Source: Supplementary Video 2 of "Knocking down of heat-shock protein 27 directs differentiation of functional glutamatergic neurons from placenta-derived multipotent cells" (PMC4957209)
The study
The authors culture multipotent cells from human term placenta, treat them with IBMX (0.4 mM) to induce neuronal differentiation, raise or lower HSP27, and test what this does to the cells' differentiation and function.

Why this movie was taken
It is part of the functional test of IBMX-induced cells. From the text, these are most likely cells in which HSP27 was silenced by lentiviral shRNA; the caption does not say so. Cells were loaded with the calcium dye Fluo-4 AM (green, brighter when intracellular calcium is higher), placed in DMEM containing 90 mM potassium chloride and 2 µM ionomycin, given glutamate (20 µM in the related experiment), and filmed live by laser scanning confocal microscopy. Single panel. Red arrows mark cells the authors single out. The methods give one reading every 5 s, but it is unclear whether this applies to the movie. No clock or scale bar is visible in the frames supplied; the moment of glutamate addition is not stated.

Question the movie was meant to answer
How does the calcium signal in individual cells behave over time with glutamate stimulation, and does it differ between cells?

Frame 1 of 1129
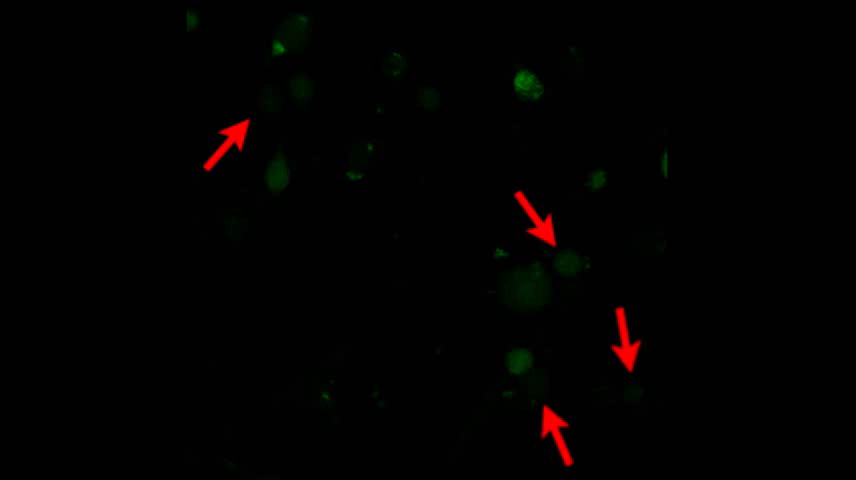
These are multipotent cells from human placenta, pushed toward a neuronal fate with IBMX, which blocks phosphodiesterases and so raises cyclic AMP; HSP27 has probably been silenced in them. A resting cell keeps cytosolic calcium near 100 nM by pumping it out or into the endoplasmic reticulum. In neurons, glutamate raises it by opening ionotropic receptors, with voltage-gated channels adding to the entry, or by releasing stores through metabotropic receptors and IP3. The experiment asks whether these cells have acquired such a response. The bath complicates this: 90 mM potassium should depolarize every cell, and ionomycin carries calcium across membranes without any receptor, so a rise alone would not prove glutamate signalling.

At this point most cells give a low Fluo-4 signal. Three of the four arrowed cells are very dim, and the round one is about three times brighter than they are, which suggests low cytosolic calcium in those three. A few neighbours are clearly brighter still, so the population is already uneven, though a single-wavelength dye cannot separate higher calcium from heavier loading. Most cell bodies look rounded, and one tapers to a point, but thin processes would be hard to see in such dim cells. Bright patches at some cell margins are probably dye trapped in organelles or blebs. Whether glutamate is already present is unknown.

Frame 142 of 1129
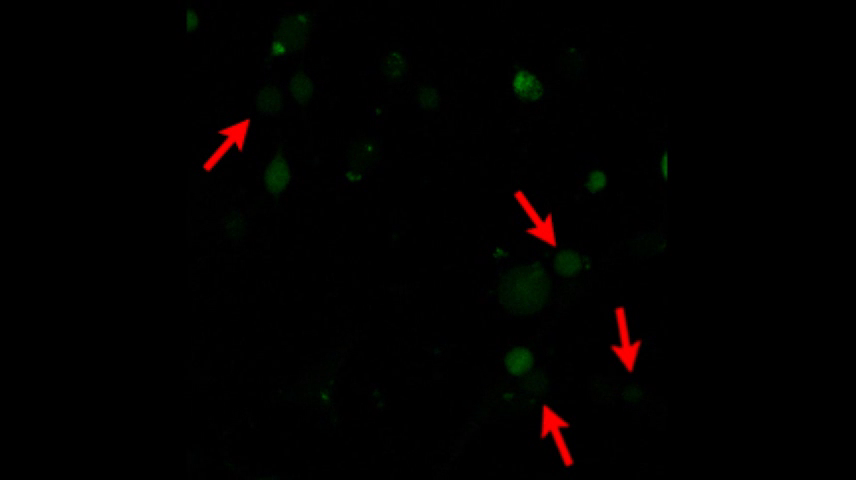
Cytosolic calcium is probably creeping upward across much of the population, by a different amount in each cell and without the abrupt jump expected when glutamate opens many channels at once. Fluo-4 gains about two thirds in the small bright unarrowed cell farther up from the round arrowed one, a third in the round arrowed cell and a quarter in the bright cell touching the lower arrowed one. The upper-left arrowed cell starts far dimmer and gains about three quarters, steepening toward the end; the lower and far-right arrowed cells gain about 30% but stay very dim. The granular cell, brightest at the start, rises only about 12%, and some marginal patches brighten while others dim, which argues against a uniform gain in detection, although a small focus shift could contribute.

A slow, shared rise with no visible wave from cell to cell fits calcium leaking in through ionomycin or potassium-driven entry, partly offset by pumps, at least as well as a weak receptor response. The tapered cell and the neighbour of the upper-left arrowed cell now show faint pointed extensions, probably existing processes made visible as their dye brightens rather than new growth.

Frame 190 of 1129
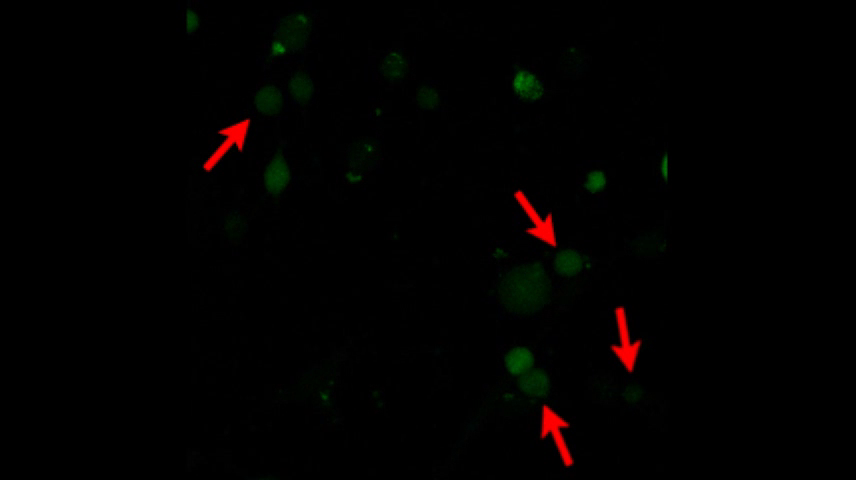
Two arrowed cells now make individual calcium rises on top of the slow climb shared by many of their neighbours. Fluo-4 roughly triples in the lower arrowed cell, from barely visible to as bright as several established cells and still rising, and nearly doubles in the upper-left arrowed cell, which has just levelled off. Entry or release is outpacing the pumps in the first and about matching them in the second. The signal fills each cell body fairly evenly, as expected when calcium spreads through the cytosol and probably the nucleus.

Meanwhile the round arrowed cell and the bright cell touching the lower responder each gain about 17%, the far-right arrowed cell about a third from a very low level, and a speckled unarrowed cell begins a steeper rise of its own. The touching cell keeps its slow slope while its partner triples, which argues against a focus or gain shift and gives no sign of calcium passing across the contact. Two processes therefore probably overlap: a slow load felt by most cells, as potassium or ionomycin could produce, and faster events that each cell starts on its own. Differences in channels, receptors, pump capacity or store filling could set the delay. The upper-left rise takes about five recorded images, slow for glutamate-gated channels alone, but neither rise distinguishes glutamate signalling from ionophore or potassium-driven entry.

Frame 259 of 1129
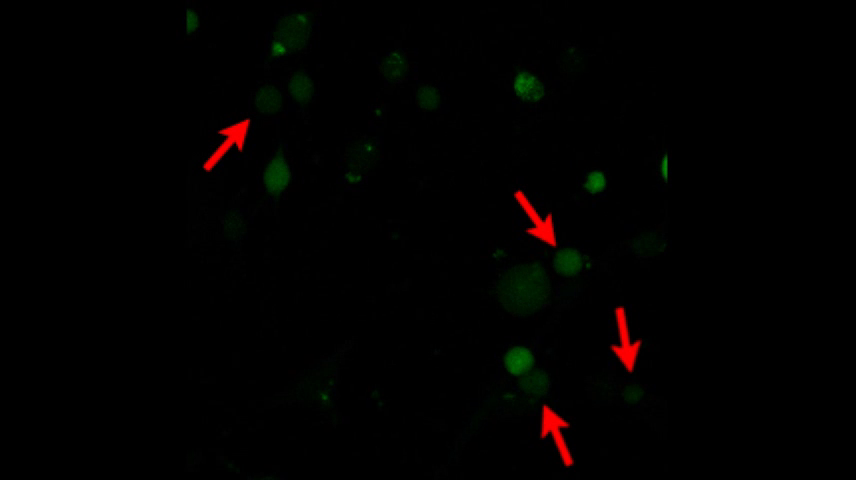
The two arrowed responders are bringing their cytosolic calcium back down, so each has made a transient, while most other cells are still loading. Fluo-4 in the lower cell peaks soon after the start of the interval and then loses about 30%; the upper-left cell loses about a third. Both fade gradually, without abrupt loss, and both outlines stay intact. Removal now exceeds entry or release, probably because channels inactivate or stores run down while plasma-membrane and ER pumps, and perhaps mitochondria, clear the excess. Dye leakage could also dim a cell, but bleaching or defocus should have dimmed the neighbours too.

Instead, the cell touching the lower responder, the round and far-right arrowed cells and the small bright cell farther up each gain between a fifth and a third. The speckled unarrowed cell crests and begins to fall, a smaller transient of similar timing to the arrowed ones, so these events are not confined to the cells the authors marked. The opposite trends show each cell setting its own calcium balance; they do not show calcium passing across the contact. A rise and fall fits glutamate signalling better than a steady ionophore leak would, but potassium-driven channel opening followed by inactivation, or ionomycin emptying stores, could produce the same course.

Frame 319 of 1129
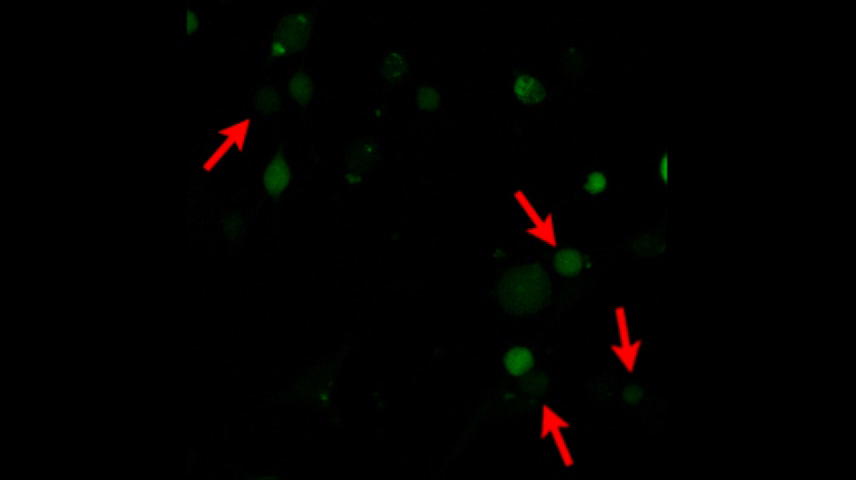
The two arrowed responders, the lower one and the upper-left one, are nearing the end of their recovery, with calcium removal still outpacing entry or release, while the other two arrowed cells keep gaining. Fluo-4 fades smoothly in both responders to roughly half the brightness they had at their peaks or less, with no second rise. If ionomycin and high potassium are still in the bath, the pumps are probably coping with a small leak while voltage-gated channels have inactivated. Dye leaking from these two cells remains possible, and only a second response would exclude it.

The far-right arrowed cell rises by another fifth and is now brighter than either responder, and the round arrowed cell gains about 15%. The small bright cell farther up and the tapered cell also climb, while the bright cell touching the lower responder is slowing toward a crest. The speckled unarrowed cell completes most of its fall. Slow loading therefore continues in most cells after the quick transients are over, and its different pace from cell to cell argues against a change in gain. Calcium entering faster than pumps remove it is the likely cause, though slow settling through the optical section could add to it.

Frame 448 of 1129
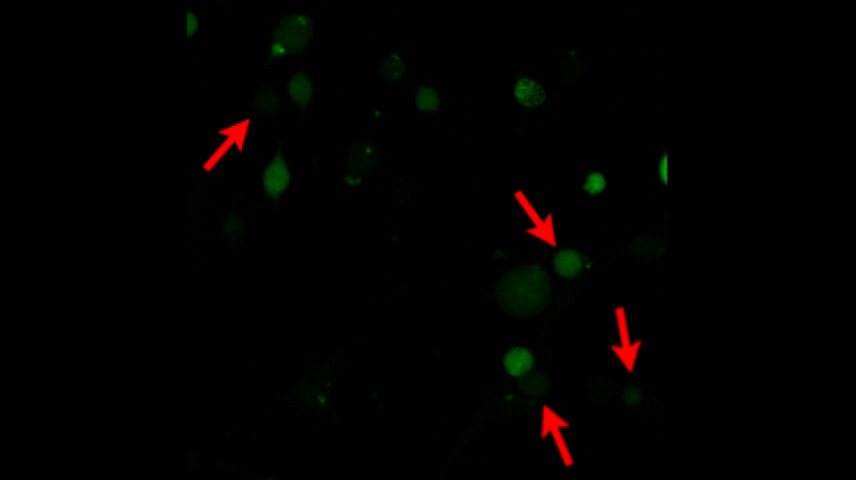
The slow calcium load crests in one cell after another, and the lower arrowed responder begins to climb again. The bright cell touching it, the small bright cell farther up and the far-right arrowed cell reach their highest Fluo-4 first, early in the interval, and the round arrowed cell a little later. The tapered cell, the unarrowed neighbour of the upper-left responder and a small unarrowed cell near that group are still gaining or just cresting at the end. Because the turning points are staggered, neither bleaching nor a shared focus or gain change explains them alone; each cell probably reaches the point where pumping overtakes entry at its own time. None shows the runaway load expected in a dying cell.

The lower responder bottoms out near the start and then rises by about 30%, so it still holds dye and some usable calcium entry or release. The upper-left responder loses only a little more and settles on a dim plateau, with no second rise. Desensitized receptors, inactivated channels or depleted stores could keep it quiet, and stores refilling in the lower cell could explain why the two differ.

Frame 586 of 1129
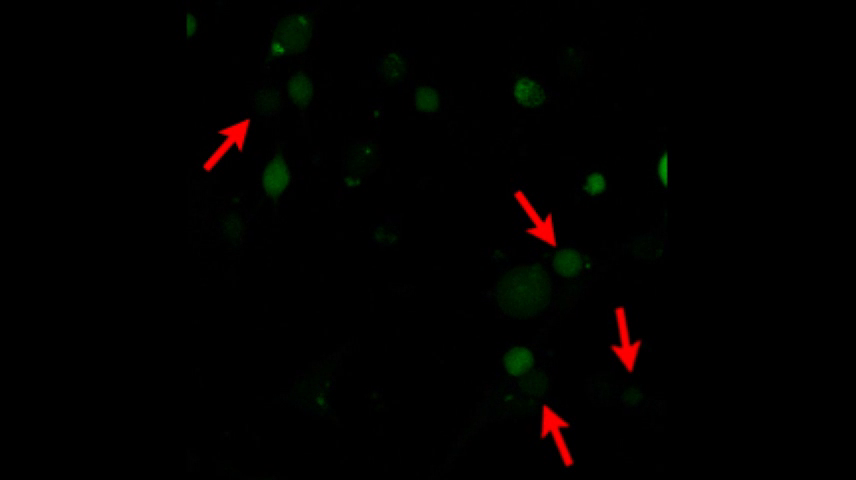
The lower arrowed responder makes a clear second calcium transient. Its Fluo-4 nearly doubles to a peak a little before the middle of the interval, reaching about 60% of the height of its first transient above baseline, and is back to slightly below its starting level by the end. The bright cell touching it shows no matching rise and simply keeps fading. The cell therefore kept both dye and a usable calcium source, which excludes dye leakage and full desensitization as explanations for its first fall. Stores that refill and release again, or renewed entry as channels recover, could drive it; glutamate is not required.

The slow load is now ebbing in some cells and not in others. The round and far-right arrowed cells, the bright contacting cell and the small bright cell farther up lose about a quarter of their signal, whereas the tapered cell, the unarrowed neighbour of the upper-left responder and a small cell near it stay close to their crests. Uniform bleaching would not spare those cells, so falling calcium probably contributes, with dye export or focus possible in part. The upper-left cell stays on its dim plateau. A dim, patchy body appears in the middle of the field and travels roughly a cell diameter or more while its neighbours stay put, probably a loosely attached cell or fragment drifting or settling rather than migrating.

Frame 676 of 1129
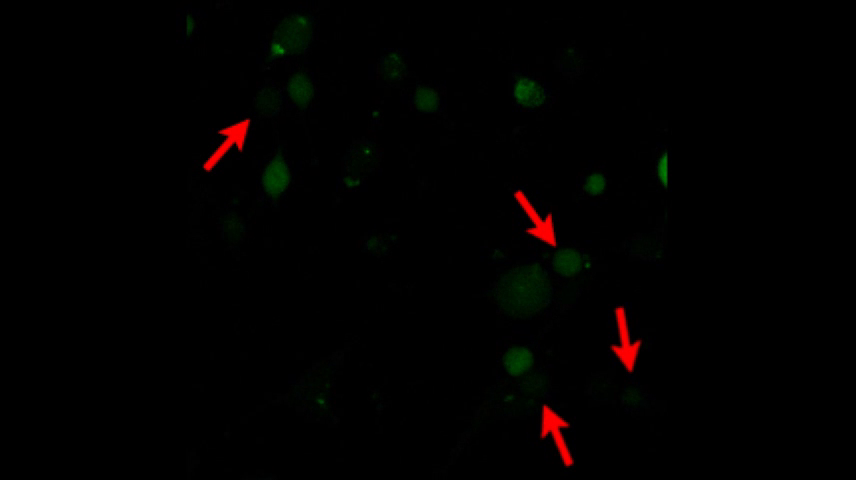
The cells generate no new calcium transient here; the lower arrowed responder finishes recovering from its second one. Its Fluo-4 falls early and then lies nearly flat, about a fifth down overall, so removal and entry have come back into balance at a low level. The upper-left arrowed cell stays near its dim plateau with no third course of its own.

The slow ebb goes on at very different rates. The small bright cell farther up loses more than a third of its signal, the bright cell touching the lower responder and the far-right and round arrowed cells about a fifth, while the large pale cell and the neighbour of the upper-left responder lose under a tenth and the granular cell less still. Cells under the same illumination should bleach by similar fractions, so much of this spread is probably calcium being cleared at different speeds, although dye export could also differ from cell to cell. The cells keep their outlines and show no calcium overload, despite the ionophore reported in the bath. The patchy body in the middle keeps shifting but more slowly, which supports a loosely attached cell or fragment coming to rest.

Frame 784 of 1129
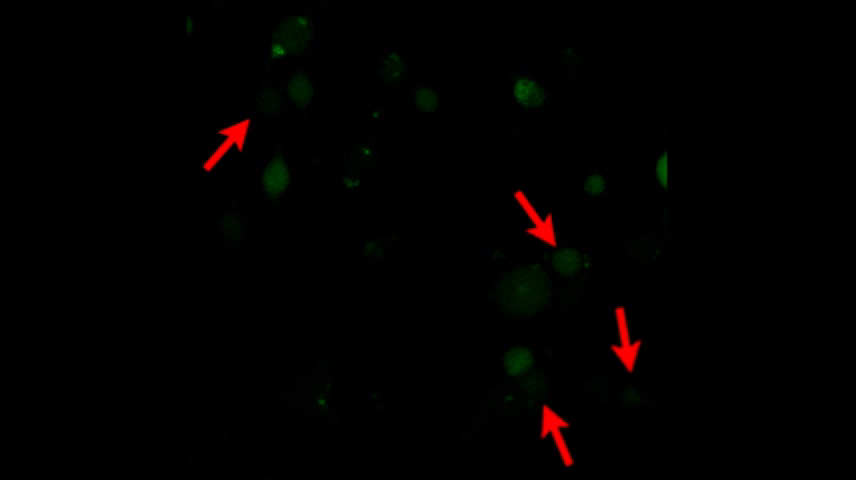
The cells remain calcium-quiet, with none making a new transient and no sign of a late, shared response to glutamate, potassium or ionophore. The slow load keeps ebbing: Fluo-4 falls by about a fifth to a quarter in the round arrowed cell, the bright cell touching the lower responder and the unarrowed neighbour of the upper-left responder, and by nearly a third in the small bright cell farther up. The granular cell barely changes. Such unequal losses under one laser point to calcium being cleared at different speeds more than to bleaching alone; unequal dye export cannot be excluded, because a single-wavelength dye reports calcium and dye content together.

The lower responder holds its faint resting level, so its entry and removal are balanced again. The upper-left responder slips slightly below its plateau, and the far-right arrowed cell, whose slow rise had earlier matched that of its neighbours, is now back near its starting level. Recovery toward the starting level, without rounding up or bursting, suggests that the pumps in these cells still work.

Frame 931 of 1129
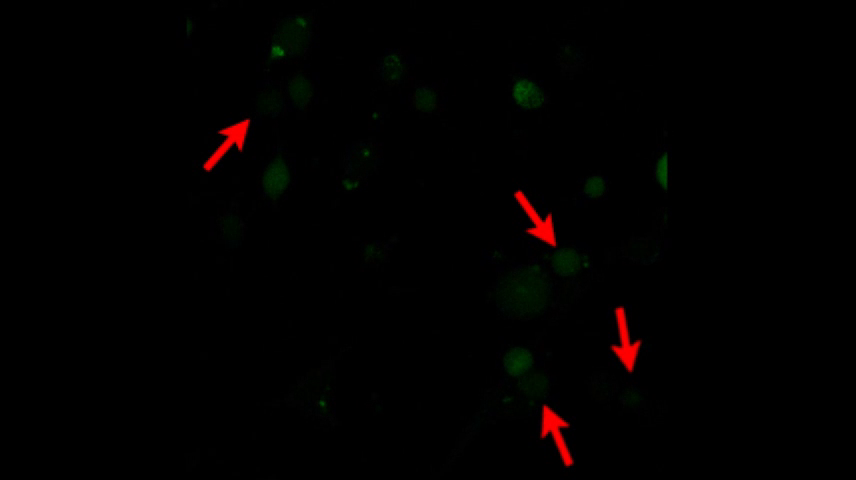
The lower arrowed responder makes a third distinct calcium transient, so it is still an active cell. Its Fluo-4 stays faint at first, climbs over several images to about two thirds of the brightness of the cell touching it, then falls at much the same pace almost to its starting level. The touching cell does not rise with it, which argues against a focus or gain change and gives no sign of calcium passing across the contact.

The three transients in this cell are each smaller than the last, and the gap between peaks lengthens from about 300 to about 390 frames. A slow, slackening oscillation of this kind is not what a steady ionophore leak would produce by itself; stores probably refill and release again through IP3 or ryanodine receptors, though renewed glutamate- or voltage-gated entry is possible. Many mesenchymal stem cells oscillate slowly and spontaneously (PMC4203723; PMC8533133), so these pulses could be a progenitor habit rather than an acquired neuronal response.

The other arrowed cells make no transient; the round one stops falling and begins to edge up. The upper-left responder's unarrowed neighbour, the tapered cell and a small cell near them lose another quarter or more, well after the ebb has nearly finished in cells that crested earlier.

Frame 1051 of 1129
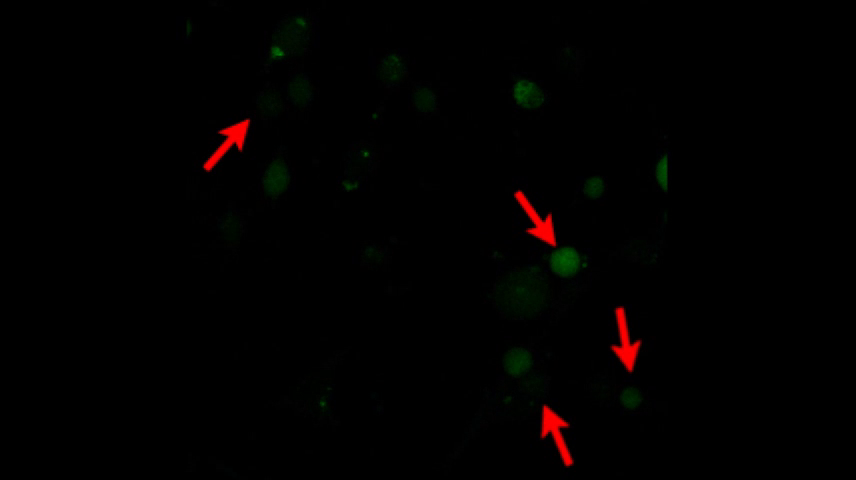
The far-right and round arrowed cells, which had so far shown only a slow rise and fall, now make fast calcium rises of their own. Fluo-4 climbs in the far-right cell from about 40% of the way into the interval, steepens, and then flattens at nearly three times its starting level, still inching up. The round cell creeps upward through most of the interval and then more than doubles within about three images at the end, with no fall yet. Its steep phase trails the far-right cell's by only two or three images. Meanwhile the lower responder fades back to barely visible, completing its latest transient.

The speckled unarrowed cell, which had made an early transient, also starts to rise again near the end. The large pale cell beside the round responder and most other unarrowed cells stay flat or fade slightly, so this is neither a gain change nor a visible wave. Both late responders evidently kept working dye.

Nearly coincident onsets in three cells that do not touch could reflect a shared bath signal, such as a solution change or a factor released by cells, or simply chance. Each cell's own threshold for store release or channel opening, probably set by receptors, store filling and pump capacity, could add the remaining delay. Glutamate could be the trigger, but the movie marks no addition, and gradual ionophore loading could also bring cells to threshold.

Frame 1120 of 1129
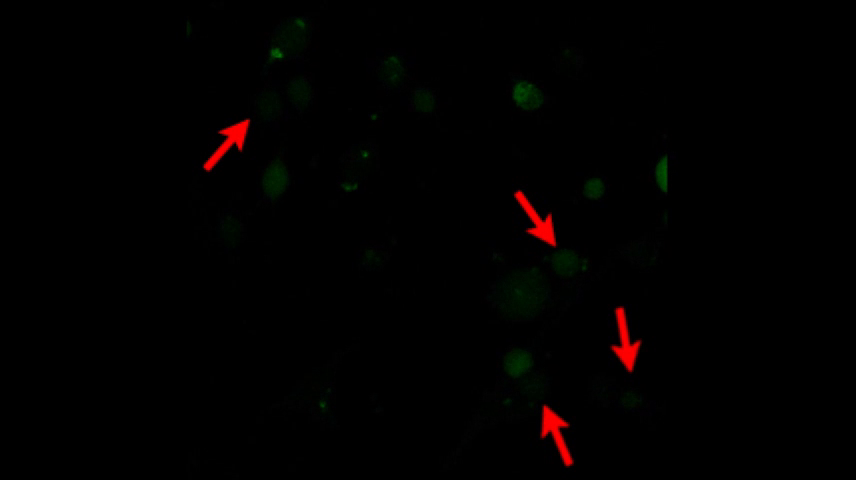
The two late responders reach their peaks together early in this interval and then clear their calcium, completing transients rather than staying overloaded. The round arrowed cell falls steadily to below its level before the rise. The far-right cell declines over the same period, more slowly at first, and ends back at its starting level. Their fast rises began two or three images apart, yet they peak almost together and reach half recovery within about one image of each other. The speckled unarrowed cell also crests here and turns down, by a smaller amount. A shared cue or coincidence could explain this; three cells cannot decide.

The bright cell touching the lower responder, the large pale cell and most other neighbours change by less than a tenth, so bleaching or defocus does not explain the fall. Pumps probably regained control as release or channel entry shut down.

The upper-left and lower responders remain quiet. All four arrowed cells, and at least one unarrowed cell, have thus shown reversible rises at different times, consistent with excitability, but without a visible glutamate addition or a control, the trigger stays unresolved, as does any effect of HSP27.

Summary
Each cell sets cytosolic calcium by balancing entry and store release against pumps, and Fluo-4 reports that balance. With no clock, timing is by frame number; the picture renews about every 10 frames, so the movie holds about 113 images (about 9 minutes if they are 5 s apart, which is unconfirmed). Two kinds of change overlap. Most cells, arrowed or not, brighten slowly by about 1.3 to 3.5 times, crest at different times between about frames 350 and 520, and fall back near or below their starting level. On top of this, some cells make shorter transients about 60 to 110 frames wide. The upper-left arrowed cell makes one, peaking near 190. The lower one makes three, near 210, 505 and 900, each smaller than the last. The round and far-right arrowed cells join the slow rise, then make late transients peaking near 1065 and largely recovered by 1120. An unarrowed speckled cell makes smaller transients near 220–250 and 1075. Staggered crests and unequal losses make bleaching or gain change a poor sole explanation of the slow component; focus drift and dye export may contribute. Channel inactivation, store depletion and pumping could end the transients, but the movie does not identify the mechanism.

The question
The movie answers this partly. Calcium behaviour clearly differs between cells: one arrowed cell responds once early, one pulses three times, two respond late, and most unarrowed cells show only the slow rise and fall. Arrowed cells were chosen by the authors, so they do not give the fraction responding. The movie does not show that glutamate causes these changes: its addition is unmarked, high potassium or ionomycin could also raise calcium, and many mesenchymal stem cells oscillate without a stimulus (PMC4203723; PMC8533133). Nor can it show an effect of silencing HSP27: silencing is inferred, and the paper's other movie compares control and silenced cells without a calcium dye, so it is no matched control. Intensity without calibration gives relative changes only.

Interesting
1. The lower arrowed cell pulses three times, about 300 and then 390 frames apart, without a matching rise in the bright cell touching it. The pair may lack effective gap-junction coupling. I am confident of the mismatch but not the cause, since they may only overlap or the neighbour may be near saturation. Dye transfer or calcium uncaging in one cell would test this. The shrinking, slowing pulses would fit stores that refill less each time; calcium-free medium or thapsigargin would test that.

2. The round and far-right cells begin their fast late rises two or three images apart, peak almost together near 1065 and fall together, with a smaller event in the speckled cell. A shared bath change, a released factor or coincidence could explain this; confidence is low. Logged perfusion and correlation across many cells would help.

3. Nearly all cells recover from the slow load, despite the reported ionomycin. Their pumps and stores may remain competent, or the effective ionophore dose may be low or falling. The return of the signal is clear; the explanation is uncertain, because dye content and calcium are not separated. Ionomycin-free controls, glutamate-receptor blockers and a ratiometric dye could separate entry, store release and glutamate signalling.

